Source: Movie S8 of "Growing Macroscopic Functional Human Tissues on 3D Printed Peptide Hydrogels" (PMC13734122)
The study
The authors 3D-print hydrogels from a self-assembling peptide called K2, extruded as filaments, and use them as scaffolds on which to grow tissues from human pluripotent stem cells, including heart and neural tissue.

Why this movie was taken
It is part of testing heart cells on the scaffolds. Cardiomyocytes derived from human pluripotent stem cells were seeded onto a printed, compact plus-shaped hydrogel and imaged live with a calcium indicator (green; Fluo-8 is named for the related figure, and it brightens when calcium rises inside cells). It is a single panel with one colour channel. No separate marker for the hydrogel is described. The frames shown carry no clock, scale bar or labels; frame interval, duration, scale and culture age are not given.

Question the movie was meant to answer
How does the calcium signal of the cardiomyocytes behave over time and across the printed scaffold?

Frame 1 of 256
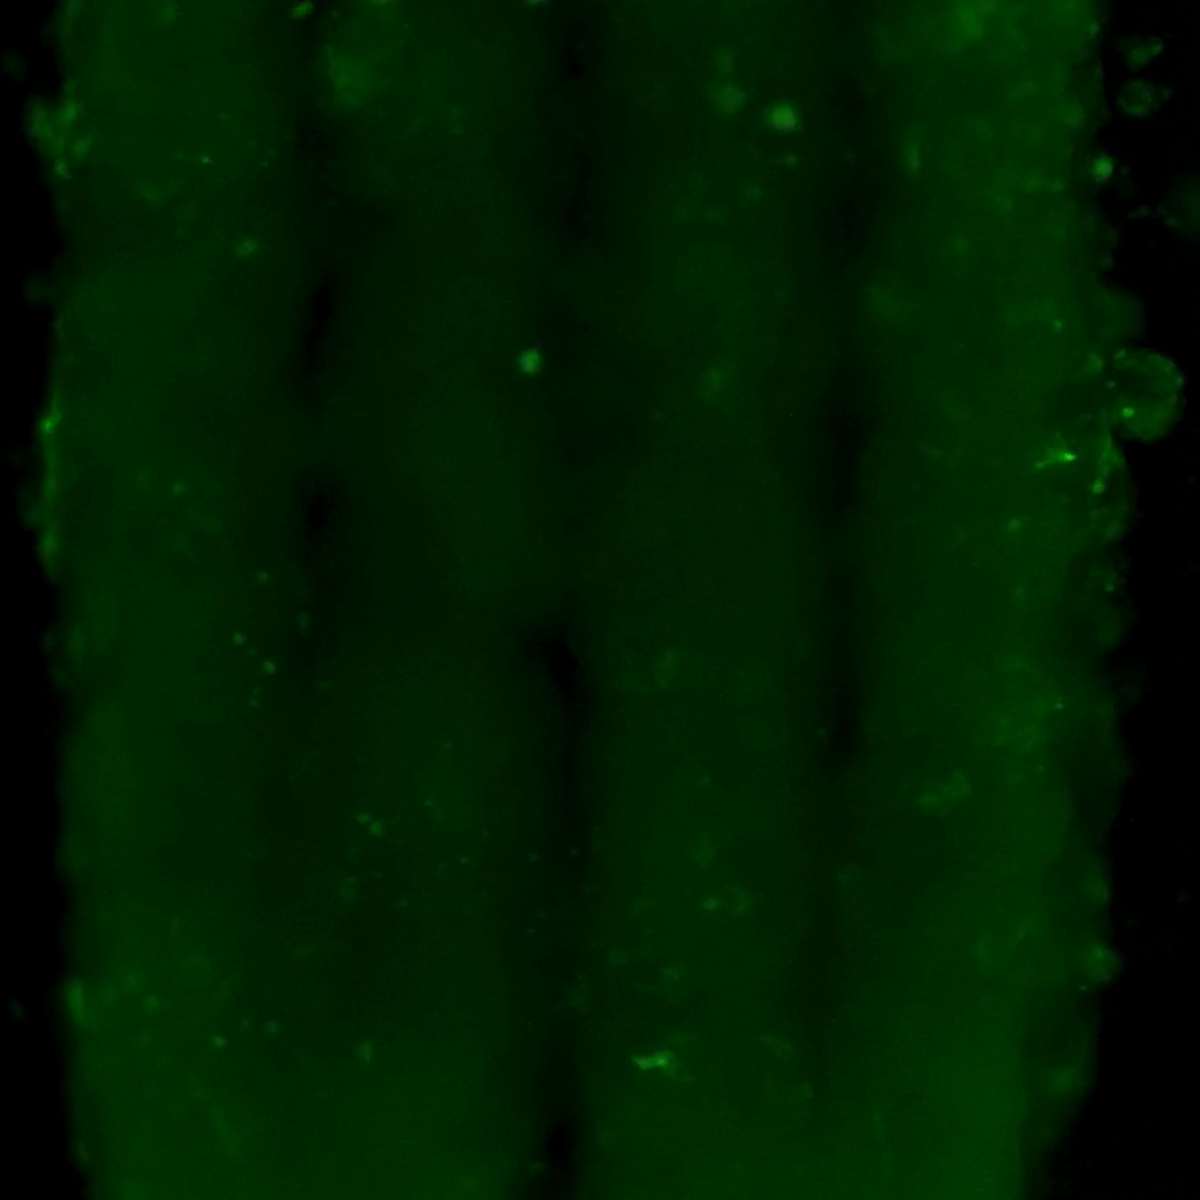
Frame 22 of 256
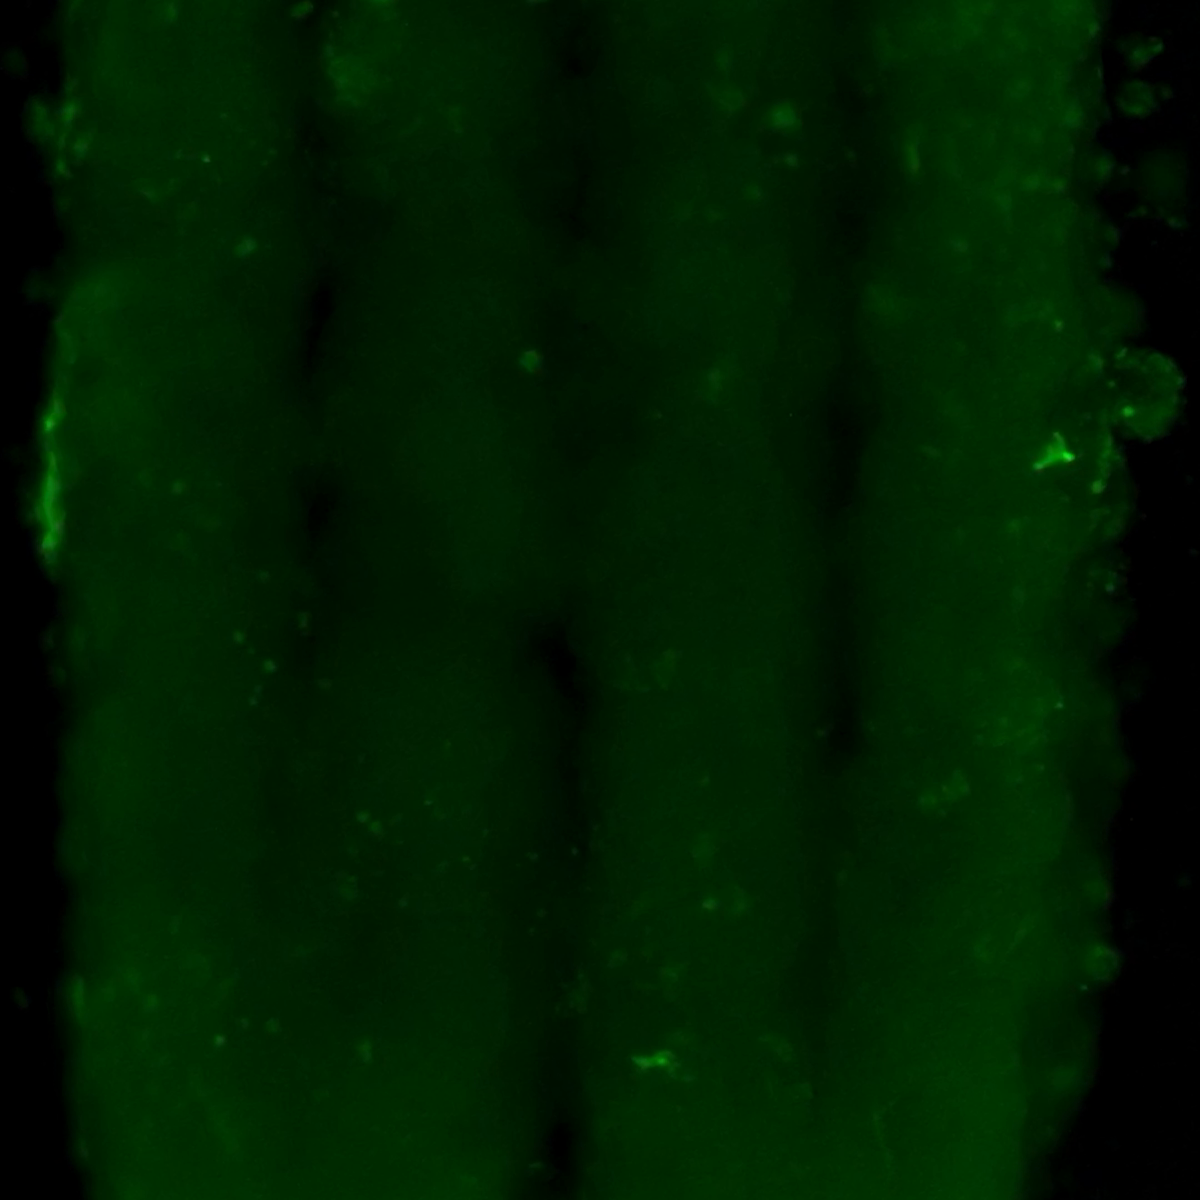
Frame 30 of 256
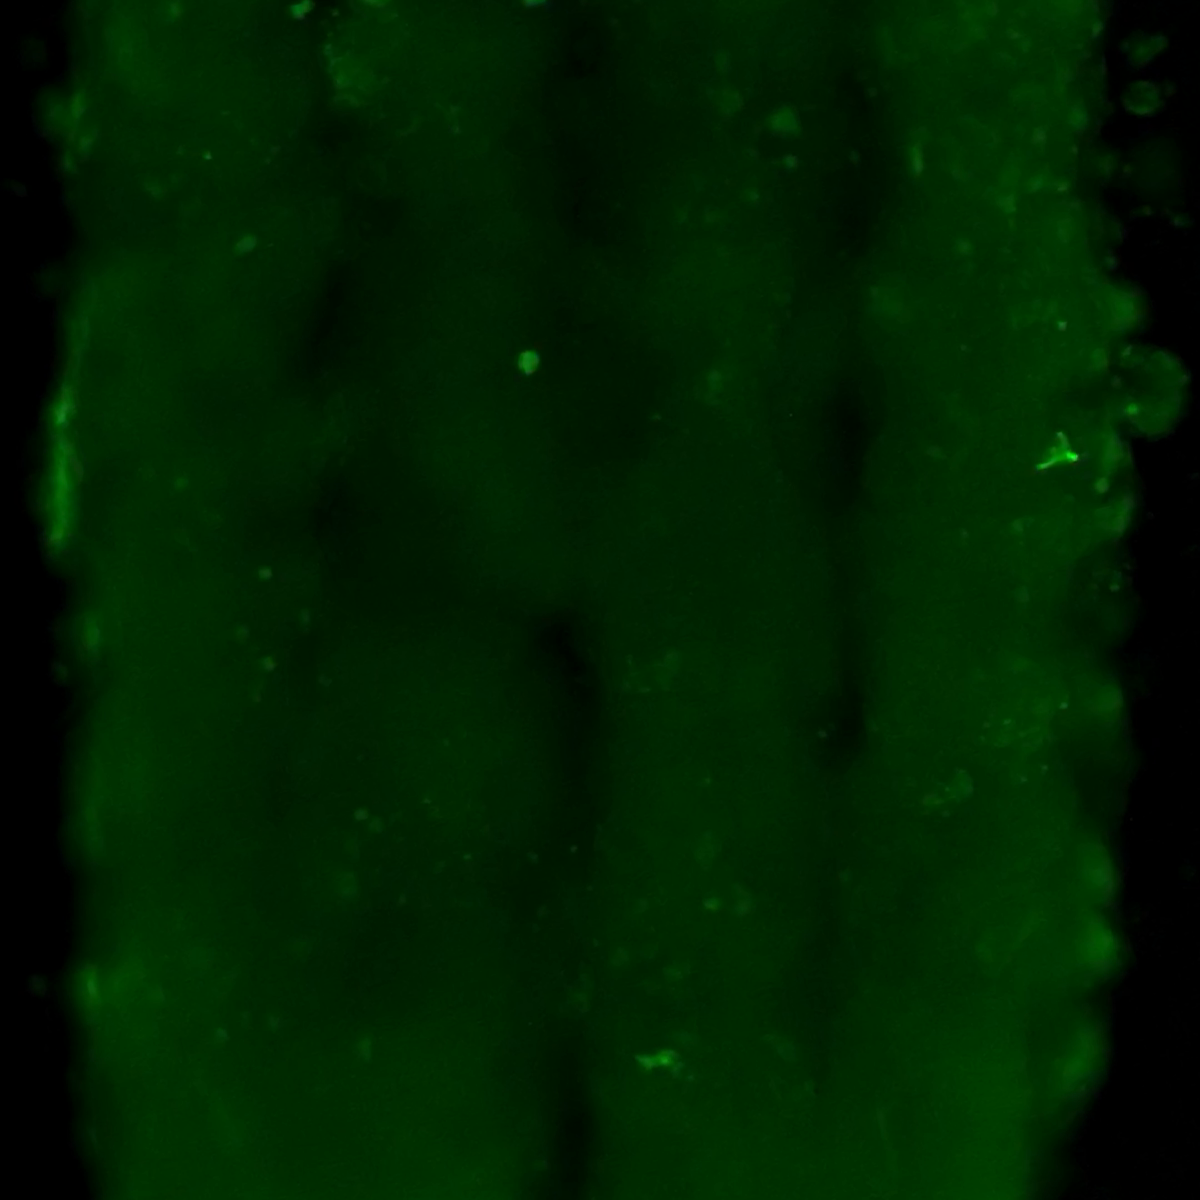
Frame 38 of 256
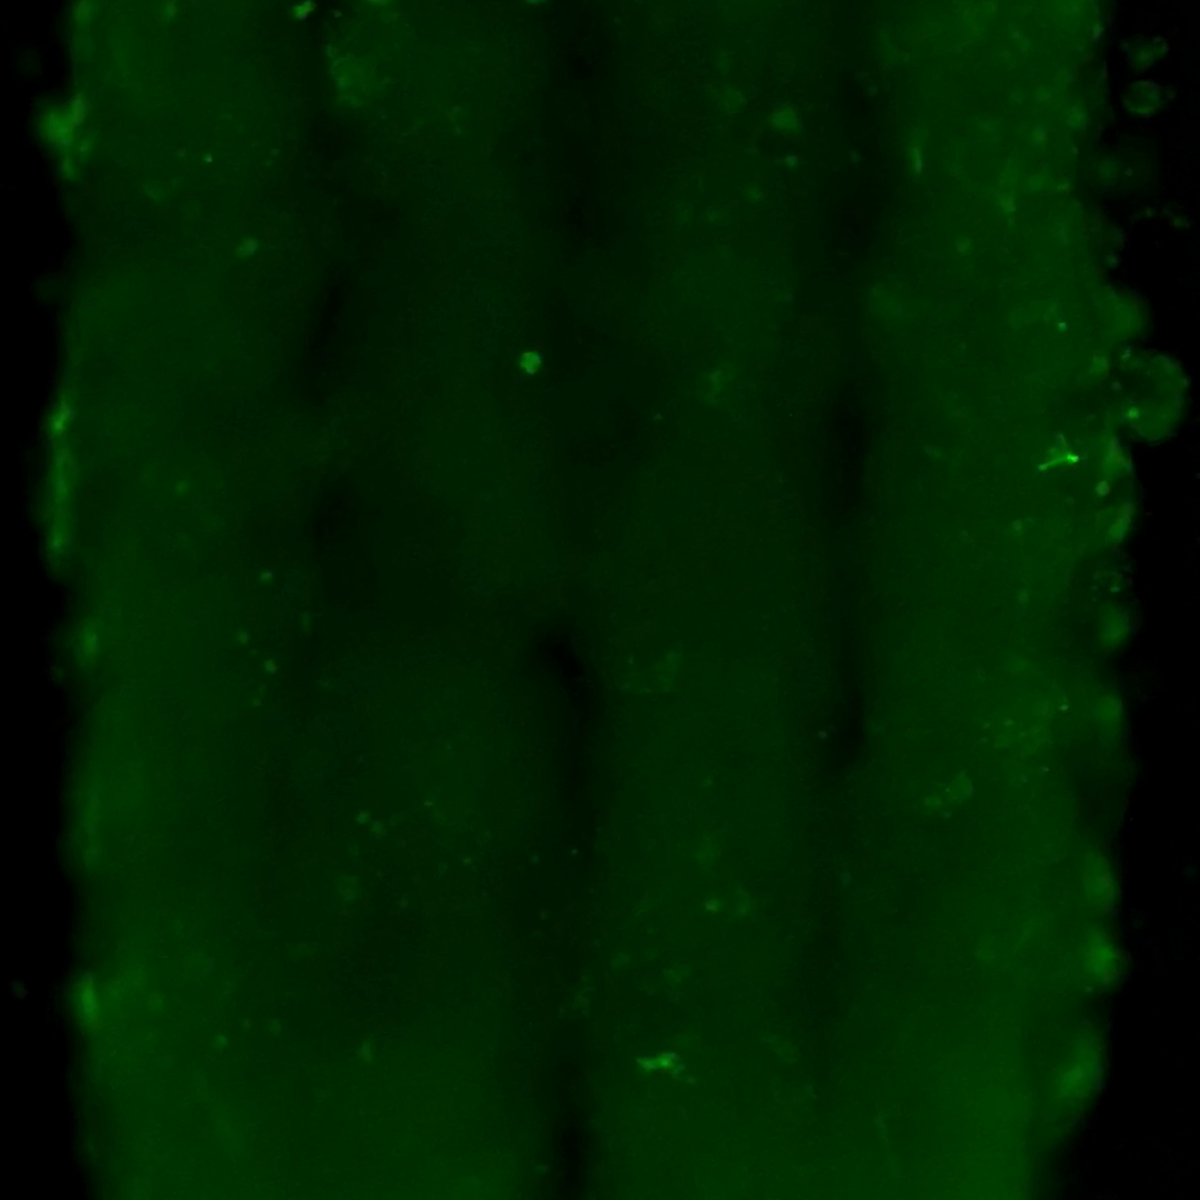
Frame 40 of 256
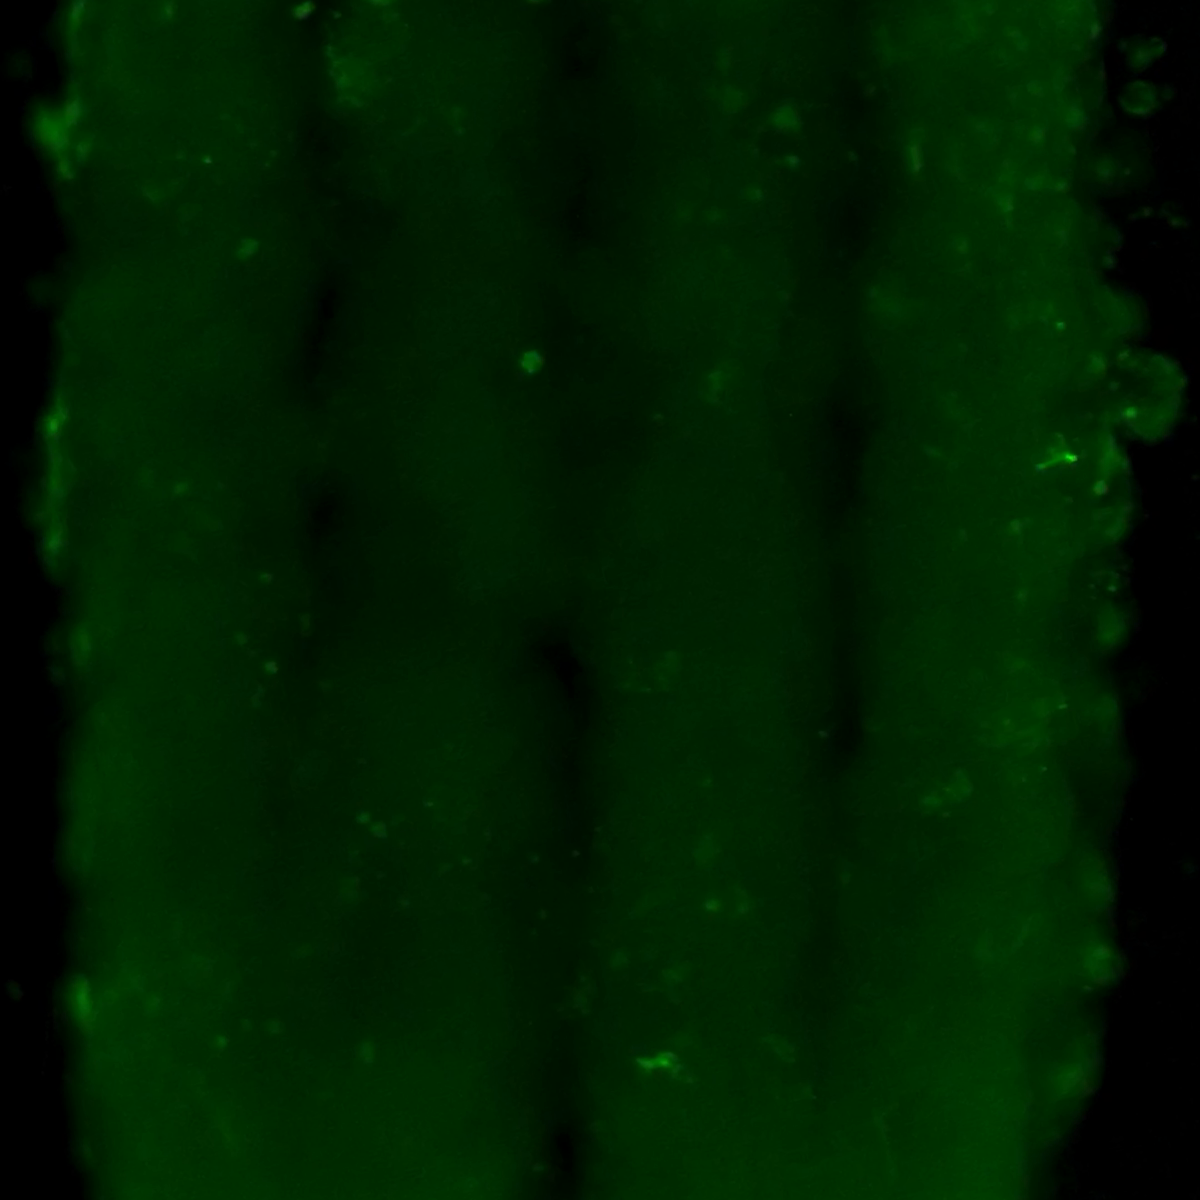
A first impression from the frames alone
The isolated round cell may run a faster rhythm of its own, about 33 frames, unlike any other group. Frames: the cell is bright at 1 to 8, dim at 15 to 22, bright at 29 to 38 and dim by 51. After the focus change a faint blurred spot at the same place is visible around 66, 94 to 101, 128 to 138, 160 to 167, 196 to 203 and 232 to 239, and is weak or absent around 77 to 87, 116 to 123, 145 to 152, 174 to 186 and 217. That spacing is roughly 30 to 36 frames. The notes treat this cell as brightening with print-wide beats, but it is bright near 1, 66, 160 and 232, when the filaments are at rest. When focus returns at 254 it is still not bright, which fits the low phase of a cycle of about 33 frames. Inference: this may be an uncoupled pacemaker-like cardiomyocyte or a non-myocyte with calcium oscillations; being faster than the tissue yet unable to drive it would point to no effective coupling. The spot is faint and out of focus for most of the movie.

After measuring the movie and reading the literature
One round cell keeps its own faster rhythm
On a printed strip of beating heart cells, one small round body (1 of 112 bright spots tested) flashes with calcium about every 34 movie frames while the strip beats about every 54, apparently without driving it or being driven by it.

What cannot be tested comes first: there is no marker, no pacing and no clock, so the identity of this cell and its lack of coupling remain inference, from one cell and seven transients.

The observation itself holds. A small round body on an inner filament brightens every 34.0 frames on average while the print beats every 54.2. I summed its light over a disk wide enough to hold the blur and subtracted a fitted background. The 34-frame rhythm explains 62 to 70% of the variance depending on detrending, and shuffled traces reach 22%. After the refocus alone it is 34.5 frames at 81%. None of 200 empty sites shows it. Of 112 bright spots, 26 had a clear period: 24 near the tissue beat, one at 66, and this one alone at 34. A disk smaller than the blur loses the rhythm.

Screen-recording repeats, 61 distinct images in 256, limit timing but cannot give one spot its own period. Three filament patches beside the cell keep 53.5 to 54 frames and do not rise at its three upstrokes in tissue rest. Those events did not visibly spread. The other four upstrokes coincide with or fall within a beat. Six of seven nearly repeat a 3:2 pattern and the seventh breaks it, so some influence of the tissue on the cell is not excluded.

The reader overstated uniqueness. The left margin has upstrokes 47 to 51 frames apart that drift ahead of the beat. In S9 one attached cluster fires at 60 to 70 frames against a tissue beat of 46 to 47. I withdraw a second fast spot at the top edge, which failed a movement-tolerant measure.

The simplest reading is a rounded, poorly attached cardiomyocyte or tiny clump beating by itself. A non-myocyte or a weakly coupled cell remains possible. Being faster does not make it a pacemaker cell; the off-beat cluster in S9 is slower than its tissue.

The paper calls S8 periodic and the prints synchronous, and mentions no off-beat cell in the passages read. Its supplement adds methods and print designs only. Figure 2E could not be opened in two tries, so a trace there is not excluded. Unsynchronised stem-cell cardiomyocytes are known, as are faster nodal-like ones. What is left as new is this single instance, and a caution against treating the print as fully coupled.

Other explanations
(1) Weakly coupled cell, entrained about 3:2: six of seven upstrokes fit, the last does not; too short to exclude. 12%. (2) Non-myocyte with calcium oscillations: fast rise and regularity argue against; no marker. 13%. (3) Focus or motion artefact: movement follows the 54-frame beat; 0 of 200 empty sites and 0 of 111 other spots give 34; rhythm present after the refocus alone. The height of the 53-63 transient overlaps the refocus and is unreliable. 4%. (4) Screen-recording or sampling artefact: repeats affect the whole image equally, yet filament patches keep 53.5-54; transients span about 7 distinct images, so not aliased. 1%.

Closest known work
Nearest, opened: PMC13271624 (passages): untreated hiPSC cardiomyocytes stay irregular and unsynchronised in calcium, improved by connexin-43 vesicles. Same: independent rhythms linked to poor coupling. Differs: a cell culture without this printed scaffold. Left as new: only the instance, one lone fast body on a print that otherwise beats together. PMC7368005 (opened): 8.9% of hESC cardiomyocytes are nodal-like and beat faster (256 vs 100/min), measured in isolated patch-clamped cells; a possible identity, untested here. PMC4710702 (opened): variable regional calcium synchrony in iPSC-CM clusters. Not opened, search openings only: PMC7523067, PMC4498815, PMC13382989 on graft-host coupling.

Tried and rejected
Rejected as causes: refocus, contraction movement, chance, empty background. Dropped from my earlier draft: the top-edge spot as a second fast rhythm, since it fails a movement-tolerant measure. Left margin kept with caution: a movement-tolerant maximum gives the same upstrokes and 49 frames at 81%, but 51-58 also fits 71%, so the fit alone does not separate it; its lead over the beat (2, 11, 8, about 21-24, 26 frames) does. Upper-left and right-margin groups (55 and 58 frames) lie near moving edges; no claim. No beats per minute: frame rate not found.

